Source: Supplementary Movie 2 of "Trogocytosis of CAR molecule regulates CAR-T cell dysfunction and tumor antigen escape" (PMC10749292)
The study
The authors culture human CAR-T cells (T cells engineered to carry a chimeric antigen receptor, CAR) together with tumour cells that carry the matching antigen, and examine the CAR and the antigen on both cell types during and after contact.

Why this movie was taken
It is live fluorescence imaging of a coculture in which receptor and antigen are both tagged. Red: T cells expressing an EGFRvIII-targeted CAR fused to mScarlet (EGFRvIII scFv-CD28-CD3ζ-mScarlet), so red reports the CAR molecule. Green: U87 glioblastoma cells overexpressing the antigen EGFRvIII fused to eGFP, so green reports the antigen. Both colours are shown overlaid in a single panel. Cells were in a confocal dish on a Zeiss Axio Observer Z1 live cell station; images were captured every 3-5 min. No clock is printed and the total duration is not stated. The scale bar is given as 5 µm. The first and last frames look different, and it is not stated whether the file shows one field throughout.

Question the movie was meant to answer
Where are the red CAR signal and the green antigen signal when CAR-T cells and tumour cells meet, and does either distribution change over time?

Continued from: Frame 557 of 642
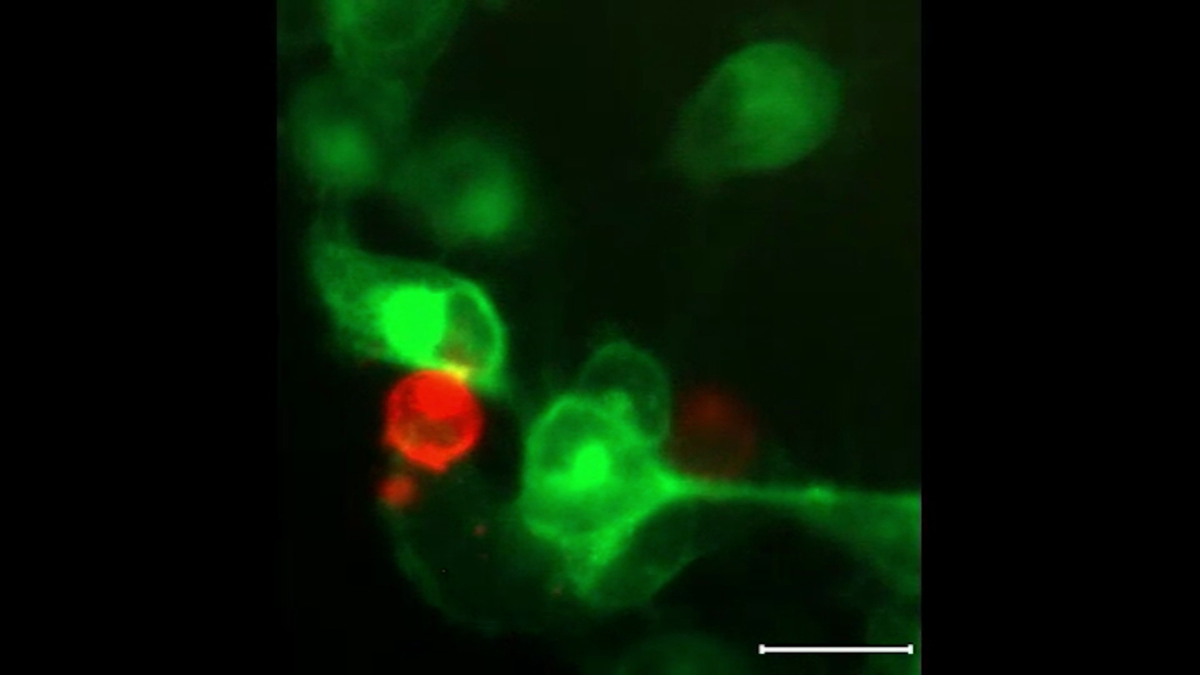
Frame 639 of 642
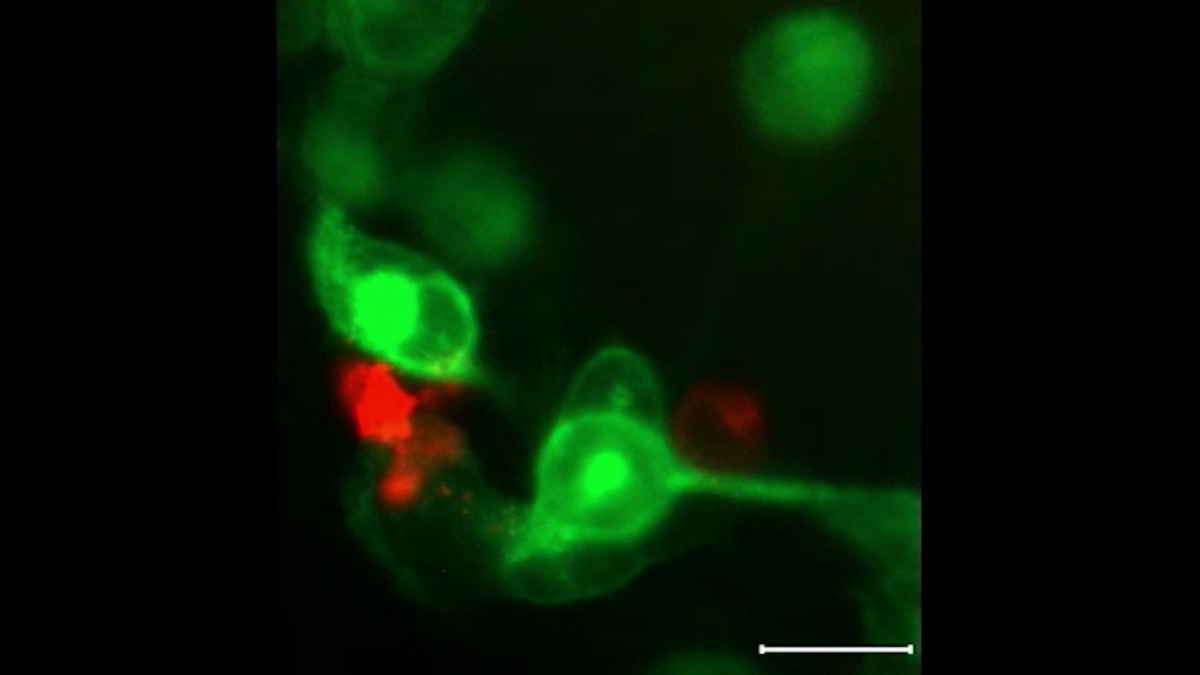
The second CAR-T cell loses its compact, synapse-facing form. It splits early into a dense CAR-rich core, about half its former saturated area, and a large faint balloon that collapses by about frame 591. Smaller pale balloons then swell and retract on the same side, alternating with irregular lobes on the other. Such repeated reversals mean the cortex is still contractile, so this is violent blebbing; it may precede death, but death is not shown. Either way, the stable synapse I described was temporary.

As the core shifts away along the tumour margin, bright CAR-EGFRvIII overlap fades to fine mixed puncta at the old contact. These could be CAR left on or taken into the tumour cell, although a thin CAR arm still reaches there.

On the dim tumour cell, CAR specks rise from two to about six from frame 597. Some trail inward from beside the rear knob; others cluster with antigen near the cell's antigen-rich interior, where the earlier specks were heading. This is the clearest sign of CAR-bearing granules moving from a T cell to a tumour cell, with surface or endosomal location unresolved. The cluster fits uptake; the blebbing T cell may also be shedding debris.

The first T cell's CAR patch re-forms away from its partner, which is now nearly spherical around its antigen pool. The distant tumour cell also becomes round, so CAR-directed killing remains unproven.

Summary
The CAR links EGFRvIII binding to T-cell activation through CD28-CD3ζ, so a contact can gather receptor, trigger killing or exchange membrane. Times are file frames; the file holds about 107 distinct images of one continuous field, so at 3-5 min each it spans roughly 5-9 h if every image was kept. The stated 5 µm bar would make a T cell only about 3 µm wide, so I give distances in T-cell widths. The dim, low-CAR T cell starts docked on antigen-rich tumour cells. By frame 117 it lies almost wholly within the tumour outline, and by 339 it is a separate ring outside, keeping its width throughout, so it moved over or under its target intact. The second, CAR-bright T cell probes with projections around 177-339, engages by 419 and holds a contact with CAR-EGFRvIII overlap through 477-557. From its flank, single CAR specks leave for a dim neighbouring tumour cell and move inward from about 393; about six are there by 597. It then condenses to a core with balloons that swell and retract repeatedly, a sign of violent blebbing and possibly coming death. Tumour cells retract from about 419, and several are round by 639, including a distant one without a visible T cell. None visibly bursts, so CAR-directed killing is unproven.

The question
CAR and EGFRvIII overlap at contacts, and CAR distribution changes in two ways. The large change, the first T cell's disc entering and leaving the tumour outline (117-339), is that cell's own receptor. The small change is granular: specks separate from the second T cell and travel more than a T-cell width across a dim tumour cell toward its interior, ending in a cluster mixed with antigen; fine mixed puncta also remain at its old contact with the antigen-rich cell. A possible single speck leaves the first T cell too (about 213-339). This supports limited transfer of CAR to tumour cells, which the paper's caption also states. The overlay cannot show whether a speck lies on the surface or inside. EGFRvIII stays in tumour cells: the mixed crescent on the second T cell, growing from about 465, is a tumour lamella crossing it, so I see no clear antigen uptake by T cells. CAR internalisation within T cells is not resolved.

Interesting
The specks gathered on the dim neighbouring cell, not mainly on the bright cell the synapse faced. A tumour lamella lay across the T cell's rear half from about 465, so membrane may be pulled from there; bright antigen could also hide specks on the other cell. T cells can shed receptor-bearing microvillus particles, or lose them to a target by trogocytosis (PMC10806406). I am moderately confident of transfer, less of uptake. Three-dimensional imaging with a tumour-membrane dye, surface quenching and a binding-dead CAR would separate transfer, shedding and internalisation.

The CAR-bright T cell loses its form after sustained contact, while the CAR-dim one stays round. High receptor density could promote activation-induced death, or the cell may simply have been unhealthy. Its retracting balloons show it was still active at the end. Confidence is low with two cells. Sorting T cells by CAR level and imaging caspase and membrane-integrity reporters with antigen-positive and antigen-negative targets would test it.

Tumour cells round up with and without a visible T cell. Soluble factors, unseen contacts or light stress could cause this, and confidence in any one cause is low. T-cell-free, untransduced-T-cell and conditioned-medium controls under matched illumination, with death reporters, would distinguish them.

